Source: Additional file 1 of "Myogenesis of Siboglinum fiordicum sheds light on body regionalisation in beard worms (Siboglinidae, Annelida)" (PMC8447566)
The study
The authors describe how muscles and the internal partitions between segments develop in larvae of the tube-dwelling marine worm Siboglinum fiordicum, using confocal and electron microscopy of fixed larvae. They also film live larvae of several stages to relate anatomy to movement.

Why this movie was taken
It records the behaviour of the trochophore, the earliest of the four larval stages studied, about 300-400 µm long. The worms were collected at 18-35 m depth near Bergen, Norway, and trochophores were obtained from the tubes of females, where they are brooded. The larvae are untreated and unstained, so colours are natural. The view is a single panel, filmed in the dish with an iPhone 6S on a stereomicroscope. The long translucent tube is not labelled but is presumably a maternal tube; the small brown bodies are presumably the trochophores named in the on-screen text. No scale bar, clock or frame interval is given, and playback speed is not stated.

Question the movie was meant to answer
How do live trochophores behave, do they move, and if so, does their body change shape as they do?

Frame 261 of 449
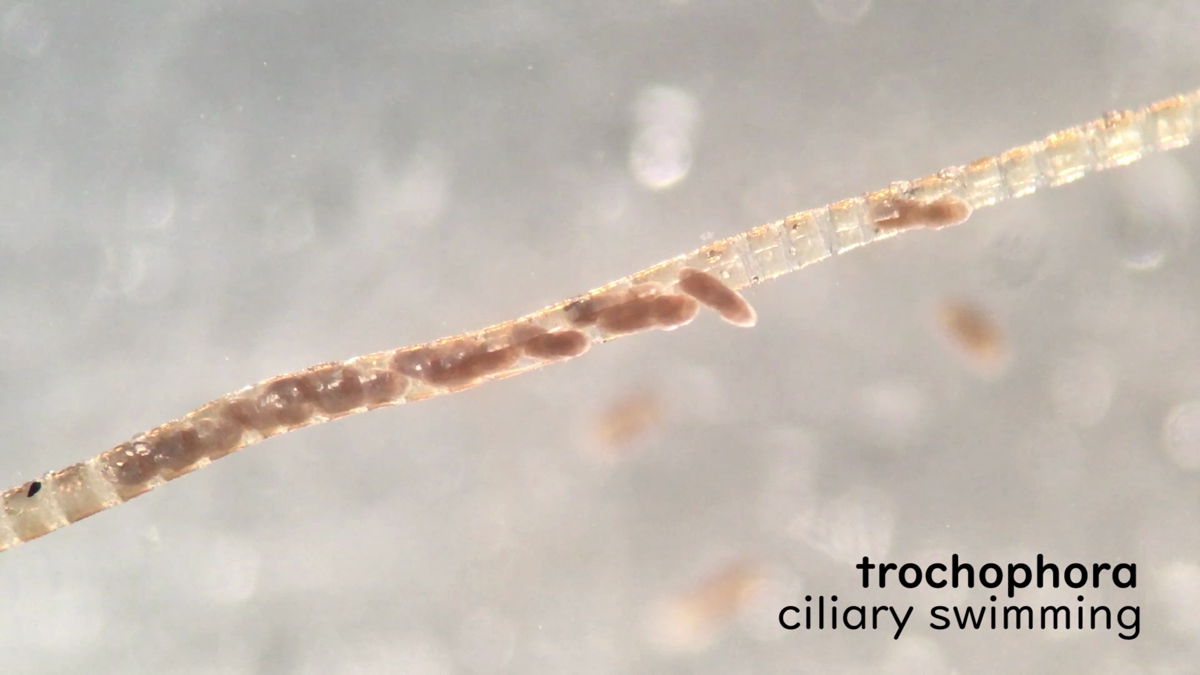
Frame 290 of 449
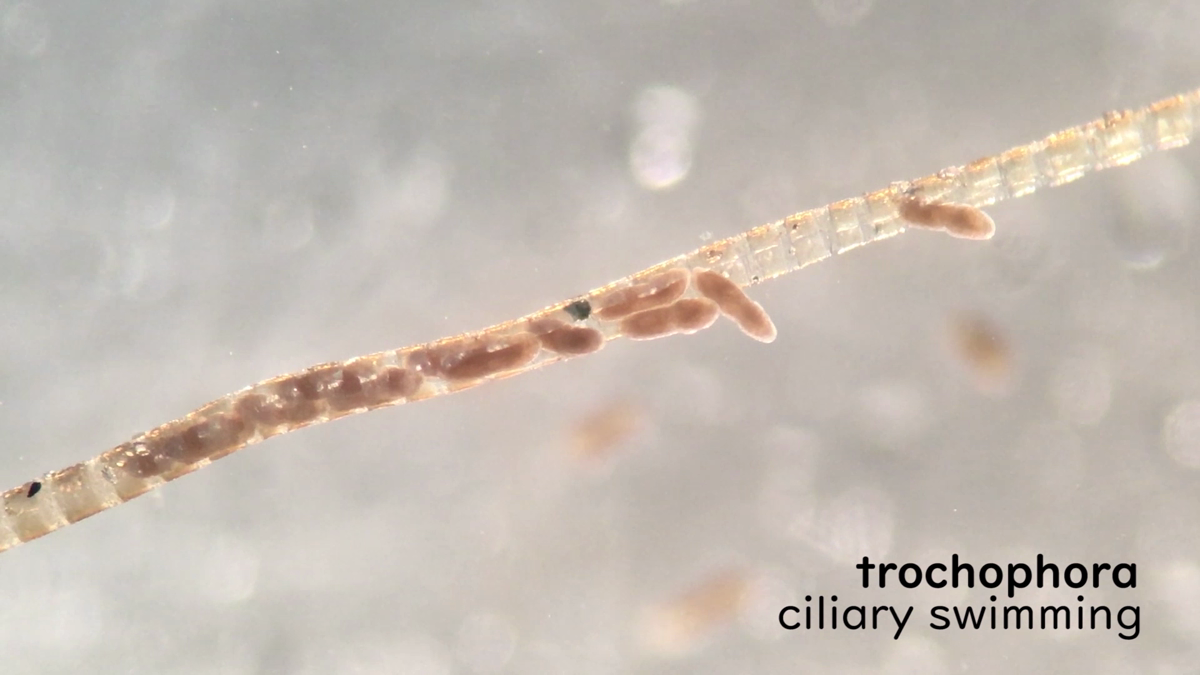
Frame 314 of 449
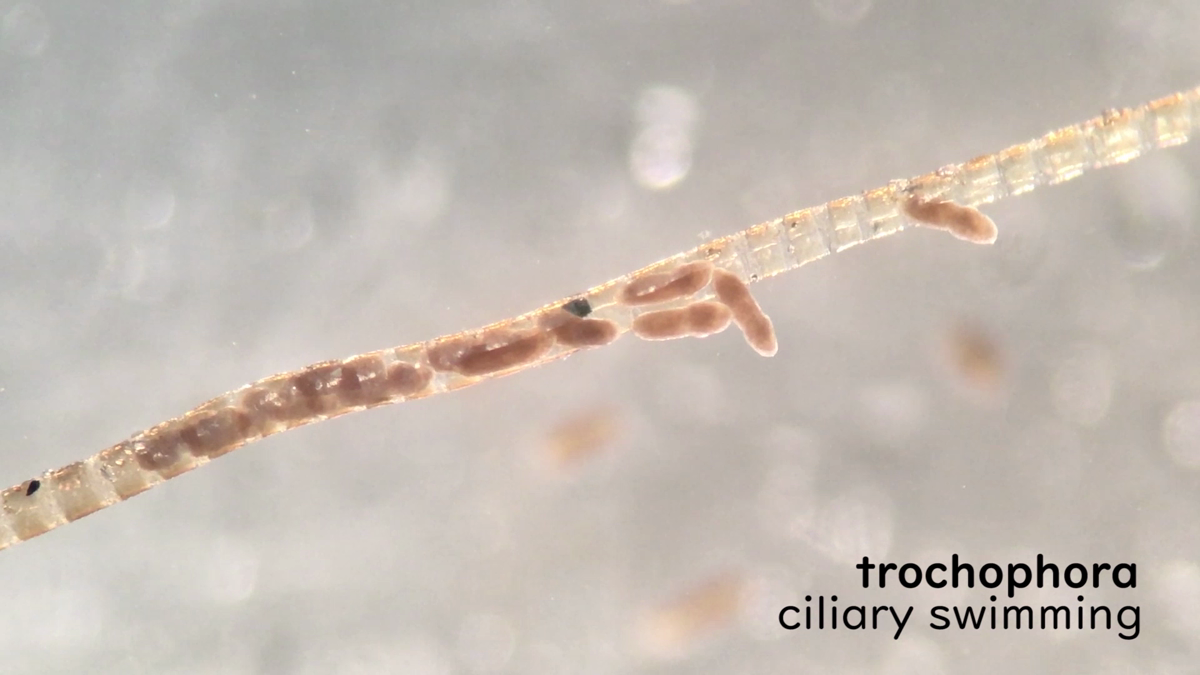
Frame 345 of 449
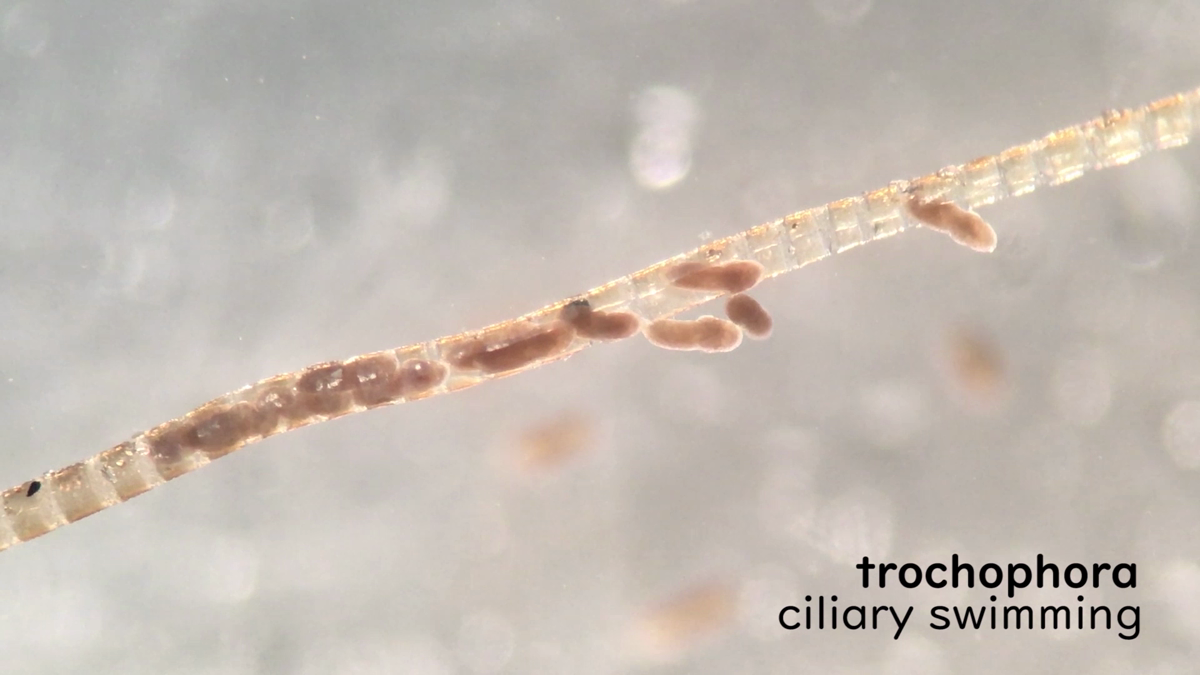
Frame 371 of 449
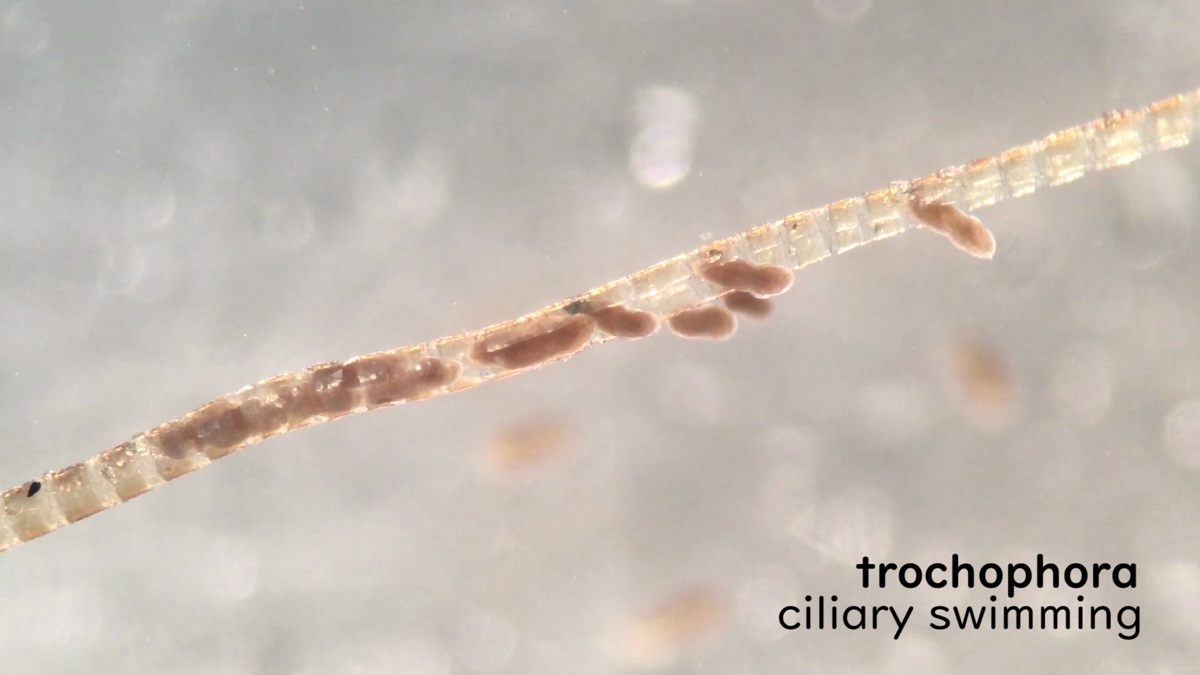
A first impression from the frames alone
Trochophores lengthen, take on a slight curve, then shorten: a possible slow muscular component in larvae labelled as ciliary swimmers. The crossing larva looks longest, and gently comma-shaped, at about frames 295-316. Its visible length then falls by nearly half by frame 345. The leader also looks slightly curved along its lower side at about frames 326-346, before it shortens in turn. Tilting a straight rod explains shortening and relengthening, but tilt alone does not curve a straight rod. The notes favour tilt because the bodies do not thicken, which remains the better reading for the shortening. The curvature is less well explained. A natural body asymmetry seen from the side, a flexible body pressed by neighbours, or weak early muscle activity could each produce it. It bears directly on whether trochophores change shape while moving.

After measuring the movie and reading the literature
Larvae look shorter because they tip downward
Three young beard-worm larvae leaving their mother's tube seemed to shorten in a film, but their measurements fit nearly rigid, slightly lopsided bodies tipping as they swim, with no sign that needs muscle.

Trochophores leaving the maternal tube look shorter with time and some outlines are faintly curved. Does that mean muscle? The decisive tests, filming from two sides or blocking muscle, cannot be made on this film, so mechanism stays inferred. I measured three larvae.

All three shorten in the image. The larva crossing the tube edge goes from 81 to 52 px, the leader from 91 to 65 px, and a third larva reaches 62 px before growing to 84 px. Lengths barely depend on colour threshold.

A contracting body of constant volume must thicken. In two of three larvae maximum width stays put: 29 px in the leader and 34-35 px in the free larva, where about 35 and 40 px were expected. The crossing larva widens from 27.6 to 30.8 px, less than the 34.4 px expected, while also blurring. The free larva is the cleanest case: it touches nothing, and relengthens at constant width as it goes out of focus. The leader does the same by eye after passing a short, dark, end-on view. This is what tipping through the line of sight looks like.

Some measurements disagree. Median width rises in the leader and the crossing larva, as contraction would predict, although a tilted view also hides the waist. The leader's front tip becomes sharper while it shortens. I do not lean on tip focus or brightness.

The curve is small. My measure recovers known bends in synthetic rods. The leader and free larva stay mostly within about 3% of length, close to error. The leader's outline notch shifts from one edge to the other, suggesting a lopsided body rolling, but sag and notch share one outline. The crossing larva reaches 3-5%, greatest before full length, while against tube and sibling. Tipping a straight rod cannot make that; fixed asymmetry or gentle pressure could.

By contrast, larvae with muscle bend plainly: an early metatrochophore folds into a C, and a late metatrochophore sweeps its body to either side. Those comparisons are by eye.

The source paper already states that trochophores have no detectable muscle, do not bend, and spin. Its Fig. 1 shows an incomplete, oblique ciliary band, and its muscle scheme starts one stage later. It does not measure live shape.

One caution: using a published tube width, these larvae would be about 430-680 um, long for trochophores. The scale is borrowed and rough.

Conclusion: the shortening is most likely an effect of view. Muscle is not supported; slight passive flexibility in one larva remains possible.

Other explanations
Passive flexing against the tube wall and neighbours, as a contributor to the crossing larva's 3-5% sag: about 15%. For: sag is largest while it touches them; the free larva stays at or below 3.5%. Against: fixed asymmetry gives the same picture; n = 1.
Weak early muscle contraction: about 3%. For: median widths rise in 2 of 3. Against: maximum width constant in 2 of 3; relengthening with defocus in 2 of 3; small sag; paper finds no muscle fibres. Not excluded: contractions below 3-4% of length.
Older larvae than labelled (early metatrochophores, which have muscle): about 5% as an explanation of any shape change. For: about 95-100 px long against a tube about 44 px wide by eye; at 0.2-0.3 mm tube diameter that is about 430-680 um, against 300-400 um in the background and 'up to 500 um' for early metatrochophores. Against: borrowed scale, and 0 of 3 show the C-bend seen in file 2. Stage error would not itself show muscle action.
Segmentation artefact: below 2% for length (stable across thresholds, visible by eye); likely for sag changes of 1-2%.
Contributors overlap, so figures do not sum to 100.

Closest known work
PMC8447566 (source, opened): nearest. Same film; says trochophores lack muscle, do not bend, and spin. What is left as new is only the measurement: shortening at constant maximum width, and a bound of a few percent on curvature in 3 larvae.
PMC1615870 (passages opened): Pomatoceros, a feeding annelid larva; muscle forms around gut and ciliary bands before body wall. Same question of timing, different species.
PMC10984269 (passages opened): Osedax, same family; larval stages and myogenesis, contractions at female metamorphosis. No comparable trochophore shape measurement in passages read.
PMC7178014 (abstract only): Urechis muscle fibres start in the trochophore, so early muscle in an annelid trochophore would not be new.
PMC9613577 (passages opened): S. fiordicum tube diameter; no larval behaviour found.

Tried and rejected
Muscular shortening: not supported on maximum width and relengthening. Automatic tracing of the bending metatrochophore failed twice on sand; replaced by a synthetic curvature control that passed, with the real bending compared by eye. Free-larva measurements clipped by the crop were dropped and redone. Leader before f294 merges with a neighbour and was dropped. Tip sharpness as proof of tipping: dropped, because leader and crossing larva disagree. Brightness as proof: dropped, not discriminating. Crossing larva before f246 was not measured.

